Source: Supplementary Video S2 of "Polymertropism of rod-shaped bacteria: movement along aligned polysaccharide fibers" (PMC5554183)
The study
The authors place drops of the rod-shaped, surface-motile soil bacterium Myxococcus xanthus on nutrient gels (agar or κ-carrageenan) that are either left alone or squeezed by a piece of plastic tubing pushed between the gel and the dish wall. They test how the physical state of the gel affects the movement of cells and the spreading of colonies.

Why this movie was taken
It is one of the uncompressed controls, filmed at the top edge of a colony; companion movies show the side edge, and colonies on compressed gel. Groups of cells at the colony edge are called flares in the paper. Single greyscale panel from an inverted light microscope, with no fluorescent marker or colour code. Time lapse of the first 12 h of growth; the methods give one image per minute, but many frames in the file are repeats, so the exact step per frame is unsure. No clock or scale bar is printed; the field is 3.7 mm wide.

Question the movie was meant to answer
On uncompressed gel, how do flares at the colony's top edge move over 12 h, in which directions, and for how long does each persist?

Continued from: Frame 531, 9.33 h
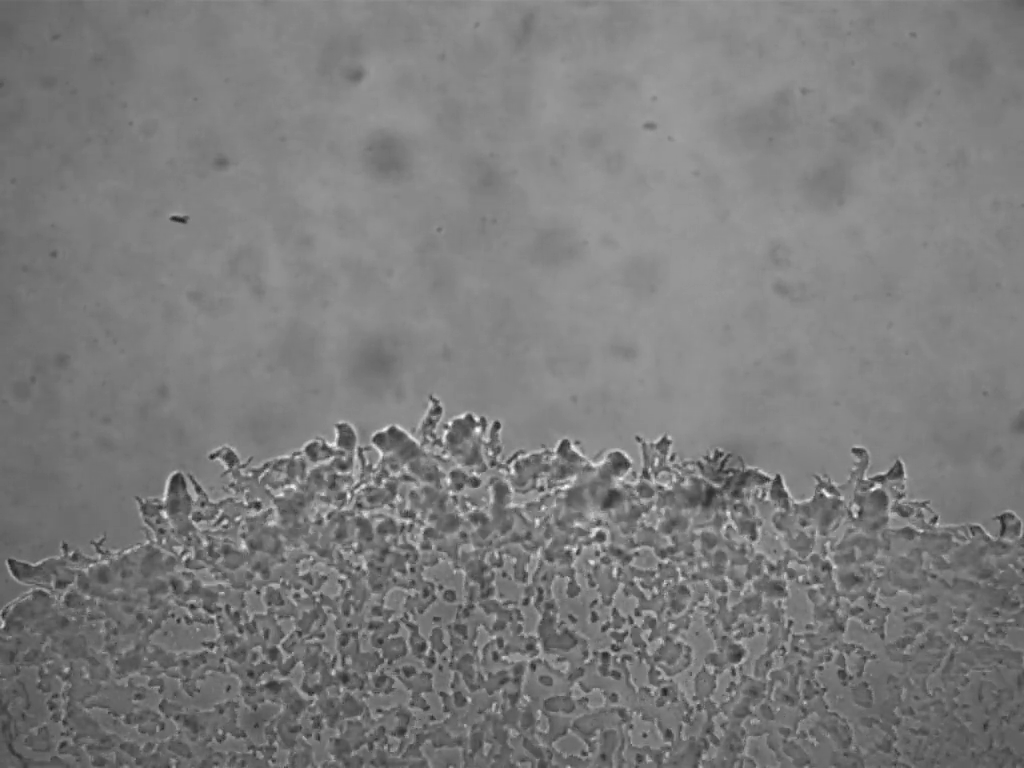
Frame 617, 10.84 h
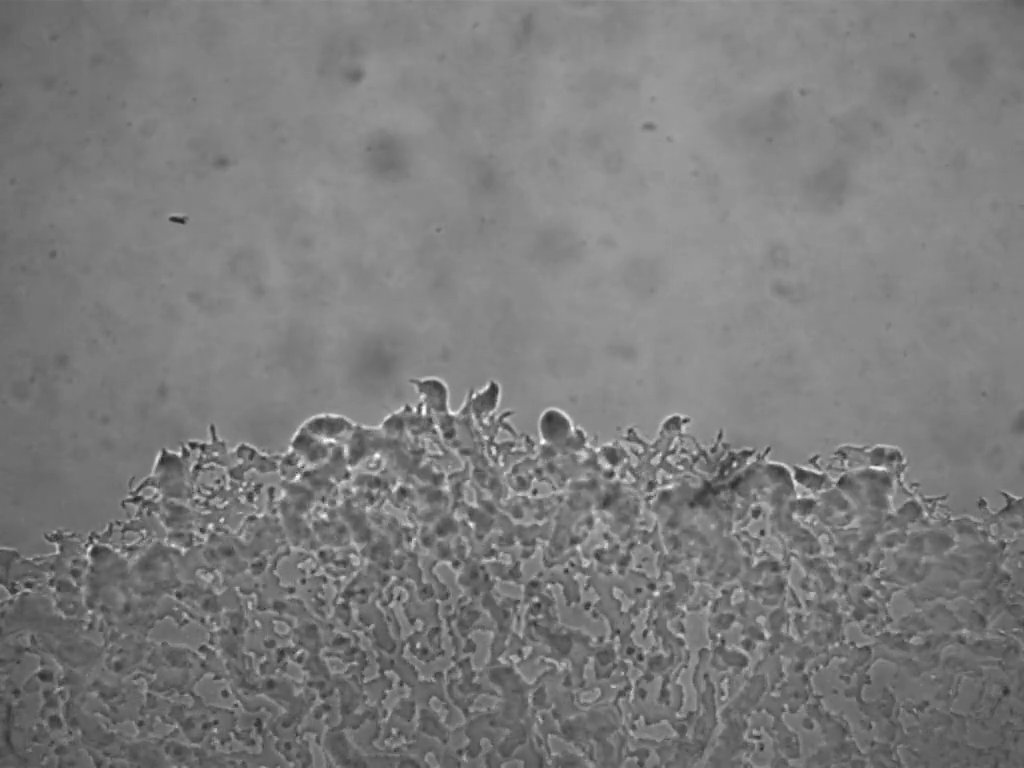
The colony now spreads more slowly: its edge averages about 70 µm in 91 minutes, or 0.75 µm per minute, against 1.2–1.4 earlier. Flares go through different fates side by side. The slender crest spike, followed for nearly four hours, gains roughly 65 µm (0.7 µm per minute); late on, its thin stem broadens into a hooked head, probably as followers catch up with slowing leaders. The broad lobe beside it narrows into a leaning pointed flare, while a small peak farther along gains about 110 µm, mostly before 10.1 h, then swells into a smooth, dark head. That repeats the sequence of advance followed by crowding.

Other groups lose their identity: two neighbours on the opposite side of the crest widen and fuse into a scalloped front, and the stalled far-flank finger joins the adjoining wedge with almost no outward gain.

Between flares, an open lacework of twig-like strands spreads from about 9.7 h, perhaps narrow files of cells sharing slime trails. Cells spread this thinly may carry the front outward less effectively, which could contribute to the slowing, as could drying gel or spent nutrients. Inside, more gaps and cords lengthen toward the rim, suggesting aligned streams, while tip headings stay individually variable.

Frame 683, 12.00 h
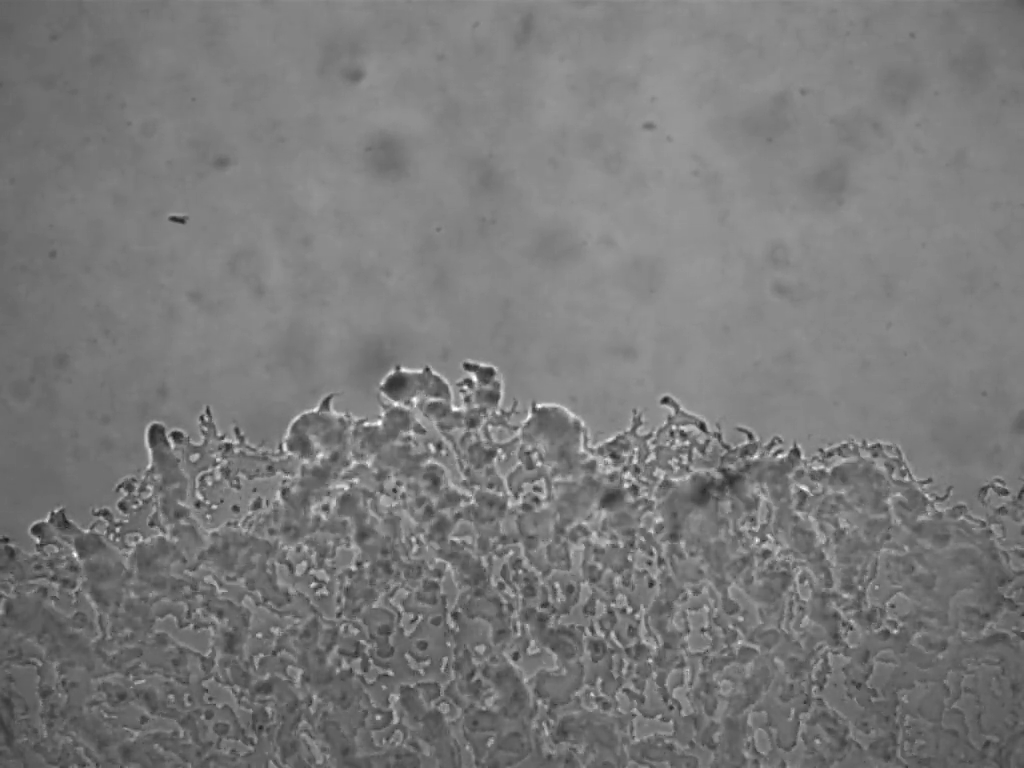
The colony ends the 12 h still cycling through advance, crowding and breakup, at the slower pace of about 0.75 µm per minute. The flare followed as the slender crest spike, now nearly five hours old, gains only about 40 µm outward in 70 minutes, but its hooked head extends roughly 110 µm along the rim. The hook curls back over a pocket of bare gel, which later narrows as the head fills, probably because followers keep arriving while its leaders turn.

The leaning flare beside it straightens, gains about 70 µm and becomes ragged. The smooth dark head nearly doubles in width with little advance and becomes paler, so its piled rods have probably spread into a thinner layer. On one flank a dark-tipped finger gains about 85 µm, more than half of it before 11.6 h, and its point then swells into a rounded dark head. Rounded fronts on the other flank break into short, curved spikes.

Flares here have lasted from under an hour to several hours. Travel is outward overall, yet single headings turn freely, as expected without a guiding gel grain.

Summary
Myxococcus xanthus spreads as cohesive groups. From other work, type IV pili pull cells along neighbours, Agl–Glt complexes drive gliding, and exopolysaccharide and slime trails hold and guide the groups; none of these molecules is visible here. For about the first hour the cells rearranged inside the colony, clumps forming and dispersing within minutes, while its rim barely moved. From about 0.6 h one group massed just inside the rim on a flank and pushed out as an early flare by about 1.3 h; after that, flares emerged all round the visible edge. They then cycled. Narrow groups advanced at up to 2–3 µm per minute, their tips swelled and stalled, probably as followers crowded behind slowing leaders, and the heads then flattened, merged or broke into new spikes. The typical edge lay roughly 0.26 mm beyond the old rim by 3.87 h, 0.52 mm by 7.39 h and 0.74 mm by 12 h. Its speed fell from about 1.5 µm per minute at 1.3–3 h to about 0.75 at the end. In other work swarms expand at up to about 1.6 µm per minute, some 90% of it due to motility, though they must grow to swarm (PMC2230681), so these rates point mainly to cell movement. Behind the front, small clumps gave way to broader patches and cords.

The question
Flares at the top edge move generally outward, fanning around the arc, with no clear common orientation: single flares lean, fork, hook and sometimes run along the rim. The frames at 3.87 h (a flare nearly parallel to the rim), 7.39 h (upright and oblique flares together) and 12.00 h (curled head) show this. Tips drift to either side, with at most a slight average lean of about 4 µm for every 24 µm of outward gain. Persistence is mostly short: about half of the prominent tips that could be followed in the colony outline lost their identity within roughly an hour, and about a third lasted more than two hours. The crest spike followed from 7.04 h lasted nearly five hours, though its head was rebuilt several times. Merging and splitting blur identity, so these lifetimes are approximate. On compressed gel, the companion movie at the long axis shows largely parallel flares; this control shows no such alignment.

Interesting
1. The cells rearrange for about an hour before the colony spreads. They may need to build cohesive groups or enough exopolysaccharide first, as proposed for the lag in pilus-driven colonies (PMC4928896), or the drop's liquid may need to soak in. The delay is clear, its cause unknown. Varying drying time and cell density and comparing pilus and exopolysaccharide mutants would separate these.

2. Flare heads swell while stalling, then split into spikes. Crowding may raise reversals until small packs realign. I am confident of the repeated sequence, but less so of the mechanism. Tracking sparse fluorescent cells at high magnification, in wild type and in reversal-defective frz mutants, would test it.

3. Twig-like lacework spreads between flares from about 9.7 h, beside smooth, rounded heads, while the edge slows to half its early speed; in other work expansion is steady. The lacework could be thin files of gliding cells on slime trails, or local differences in surface wetness, and drying or local nutrient loss could slow the front. I am sure of the slowing and the two forms, but unsure of their origin. Imaging single cells, staining slime, controlling humidity, and comparing mutants lacking pili or gliding would help.

